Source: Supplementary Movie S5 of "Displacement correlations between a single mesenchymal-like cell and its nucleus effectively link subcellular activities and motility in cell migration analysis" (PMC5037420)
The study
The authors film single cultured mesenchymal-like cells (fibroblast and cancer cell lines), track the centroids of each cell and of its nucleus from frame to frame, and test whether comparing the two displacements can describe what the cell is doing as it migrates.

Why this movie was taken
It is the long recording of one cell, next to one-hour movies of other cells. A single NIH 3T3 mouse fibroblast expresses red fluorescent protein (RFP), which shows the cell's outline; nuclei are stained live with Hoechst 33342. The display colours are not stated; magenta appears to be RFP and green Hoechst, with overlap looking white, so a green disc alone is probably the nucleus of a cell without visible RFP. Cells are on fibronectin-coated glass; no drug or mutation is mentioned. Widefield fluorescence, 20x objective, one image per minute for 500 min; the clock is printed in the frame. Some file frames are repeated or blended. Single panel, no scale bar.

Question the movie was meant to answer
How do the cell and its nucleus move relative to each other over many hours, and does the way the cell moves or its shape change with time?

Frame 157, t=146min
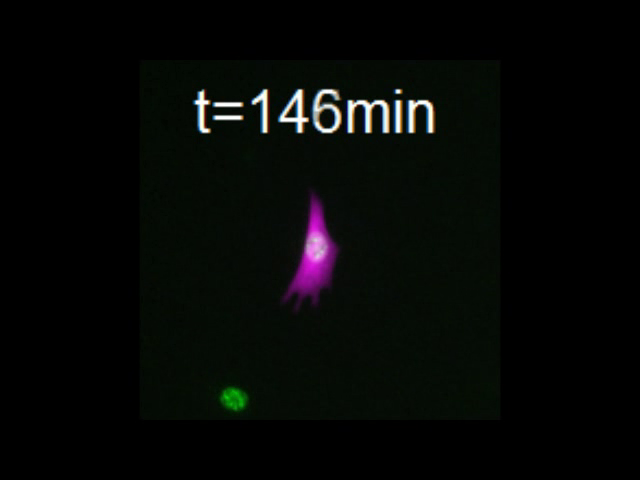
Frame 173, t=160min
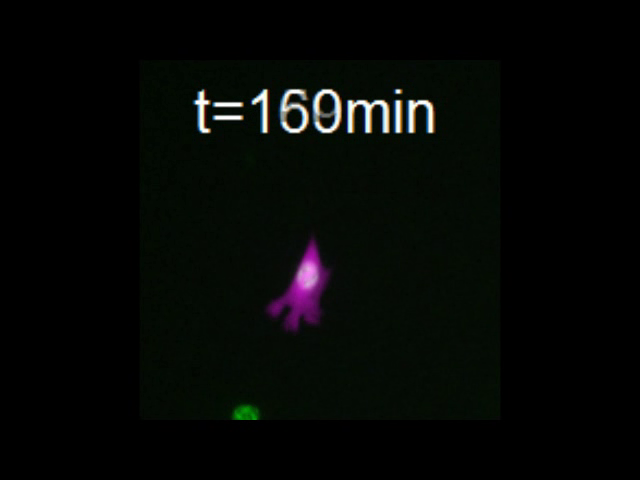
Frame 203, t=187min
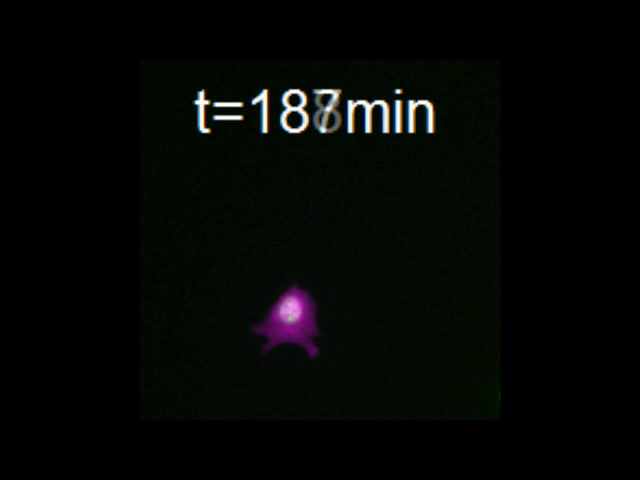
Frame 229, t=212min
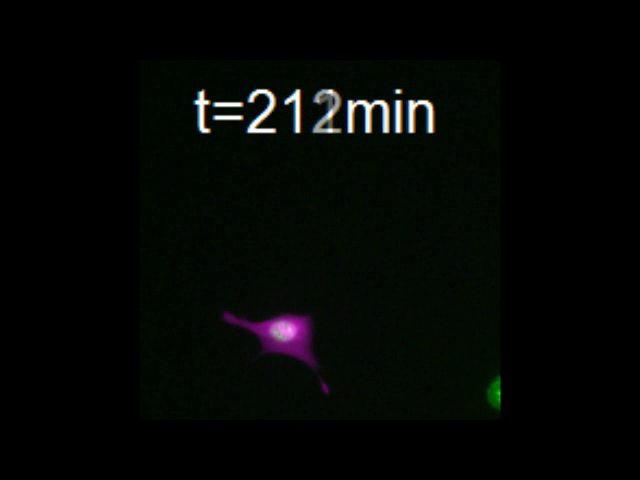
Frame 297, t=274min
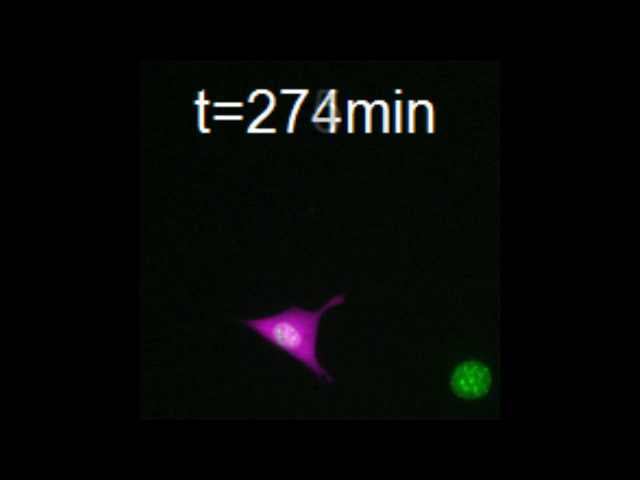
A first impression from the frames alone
The fibroblast retraces its own path on the return run and loses direction near the place where it shed its tail. Compared by eye across the contact sheets, the nucleus on its way back (360, 371 and 384 min) lies on nearly the same line it followed out (146, 160 and 172 min). The sideways difference is a small fraction of a nuclear length over about two to three nuclear lengths of travel. The leading arm's tip comes close to the old tail fragment at about 371-384 min. The sustained run then stops, and both ends begin to protrude. A simple polarity flip along a fixed axis would give a rough return. However, between the runs the cell spent two hours sending arms in several directions and turning its nucleus, so such a close retrace is not guaranteed. Other cell types are known to deposit or remodel matrix and to prefer their own tracks. It is an inference that this fibroblast follows a footprint of integrin-bound membrane or remodelled fibronectin, or that reaching its own residue ends the run. The notes report the return but not the overlap.

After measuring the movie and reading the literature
A wandering fibroblast walks back along its trail
In the one return run filmed, a single mouse fibroblast went back along its own earlier path to within about one micrometre, but a count of its arms does not show that the old trail guided it, and one run cannot separate trail-following from a lucky choice of direction.

A single 3T3 fibroblast ran across fibronectin-coated glass for over three hours, stopped, put out arms in several directions for about two hours, then ran back. The first reader judged by eye that it came back over its own path. In this 1 run of 1 cell, it did. At 345-384 min, over 62 px, the nucleus lay a median of 1.0 px from its outbound track and the cell centroid 0.66 px, against a nuclear diameter of 23 px. The nucleus began about 7 px to one side and converged. The new front also advanced along the line on which the old tail had withdrawn. Fixed landmarks moved little sideways, so drift did not make the match.

What is not shown is why. If the old trail helped arms to hold, arms on it should outlast arms off it. Counted one by one, 2 of 13 arms on old ground and 0 of 8 off it still held their tip site 20 min later, which is no support (p=0.50). Three of four pre-return arms on old ground failed. Old ground at the cell's lower side was also given up at once during the return, and on its way out the cell had held 87% of its new area on virgin ground. In favour of a trail, small new patches at matched distance from the edge lasted longer on old ground, and simulated reversals rarely matched the nucleus (0.01 or less) though the cell centroid less rarely (0.02-0.07). But the patch measure partly restates where the cell went, and the whole return is about one arm length at one bearing: roughly one choice, noticed afterwards. A streak in the coating would look the same.

The second claim, that reaching its own residue ended the run, is weak. The spot was absent before the cell came. The cell slowed soon after an arm came near it, but the arm went past, direct overlap came later, a dimmer spot remained, and old ground continued ahead.

The one-hour movies hold no comparable reversal, 0 of 4. The authors plot the overlap in Fig. 3a but do not discuss it in the section on this movie or the supplement text. Return to visited ground is established for MDCK and Caco2 cells, and milder in RPE1. What is left is one well measured fibroblast example with its cause untested. A decisive test needs many free reversals on labelled matrix.

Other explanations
1. Self-laid footprint (deposited or remodelled matrix, retraction fibres, membrane) that helps arms hold, about 30%. For: the convergence; P 0.003-0.01 (nucleus) and 0.02-0.05 (cell) against reversals with 10-30 degree spread; at matched distance from the cell edge, new area on old ground was held at 0.62-0.77 against 0.09-0.27 off it at 216-345 min, out to 16 px, and a mirrored footprint gave no clear difference. Against: the arm count above; 3 of 4 pre-return arms on old ground failed; an arm whose tip lay just outside (292-360 min) was followed by a 33 px advance toward it; on the lower side, new area on old ground held only 0.27 at 300-345 min and 0.01 at 345-384; after 400 min old-ground area held only 0.34-0.50; 0.87 held on virgin ground outbound. Pixel persistence partly restates where the body went.
2. Pre-existing scratch, fibre or coating streak, about 25%. No line seen; no transmitted-light or fibronectin image to exclude it.
3. Drift or segmentation artefact, about 5%. Landmarks nearly fixed sideways; nucleus, cell and the authors' own plot agree.
END OF RUN CAUSED BY RESIDUE: about 5-10%. Near-contact loosely coincides with slowing (1 event), but the arm extended past the fragment, direct overlap followed the slowing, and old ground continued ahead. Failing health or light damage is a plausible alternative (cell area about 3000 to 2000 px), also untested.

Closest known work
Nearest, opened (passages): PMC8257581, Cell migration guided by long-lived spatial memory, 2021. Motile cells deposit long-lived footprints including fibronectin and laminin and tend to stay on visited ground; MDCK and Caco2 clearly, RPE1 mildly; 1D lines and homogeneous 2D coatings; cell fragments and remodelling are named as possible components. Same: return over visited ground. Differs: one NIH 3T3 fibroblast, unconfined on fibronectin glass, line match finer than the nucleus, and it halts inside old ground rather than turning at its edge. Left as new: only one measured fibroblast example, cause untested.
Abstract or search snippet only: PMC5695906 (hemocytes lay laminin streaks that strengthen migration); PMC7552779 (corneal fibroblasts make fibronectin tracks in 3D fibrin used by other cells); PMC10397319 and PMC9786993 (migrasomes on retraction fibres; bears on the fragment only).

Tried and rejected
Drift as cause of the overlap: rejected. Fragment was on the glass before the cell: not supported, no spot in frames 1-45. Old ground makes whole arms hold: tested by counting, not supported. Return stops for lack of trail: rejected. Virgin ground cannot support protrusion: rejected by the outbound run. Complete uptake of the fragment: not supported; partial loss cannot be separated from bleaching and compression. Repeat in S1-S4: no suitable run. An earlier draft put the footprint first at 40%; the arm count made me lower it. Caveats: arms are cut by an automatic body/arm rule and some are one structure followed in pieces; the simulation library is small, mostly this cell's own track, and the nuclear start offset penalises straight nulls.

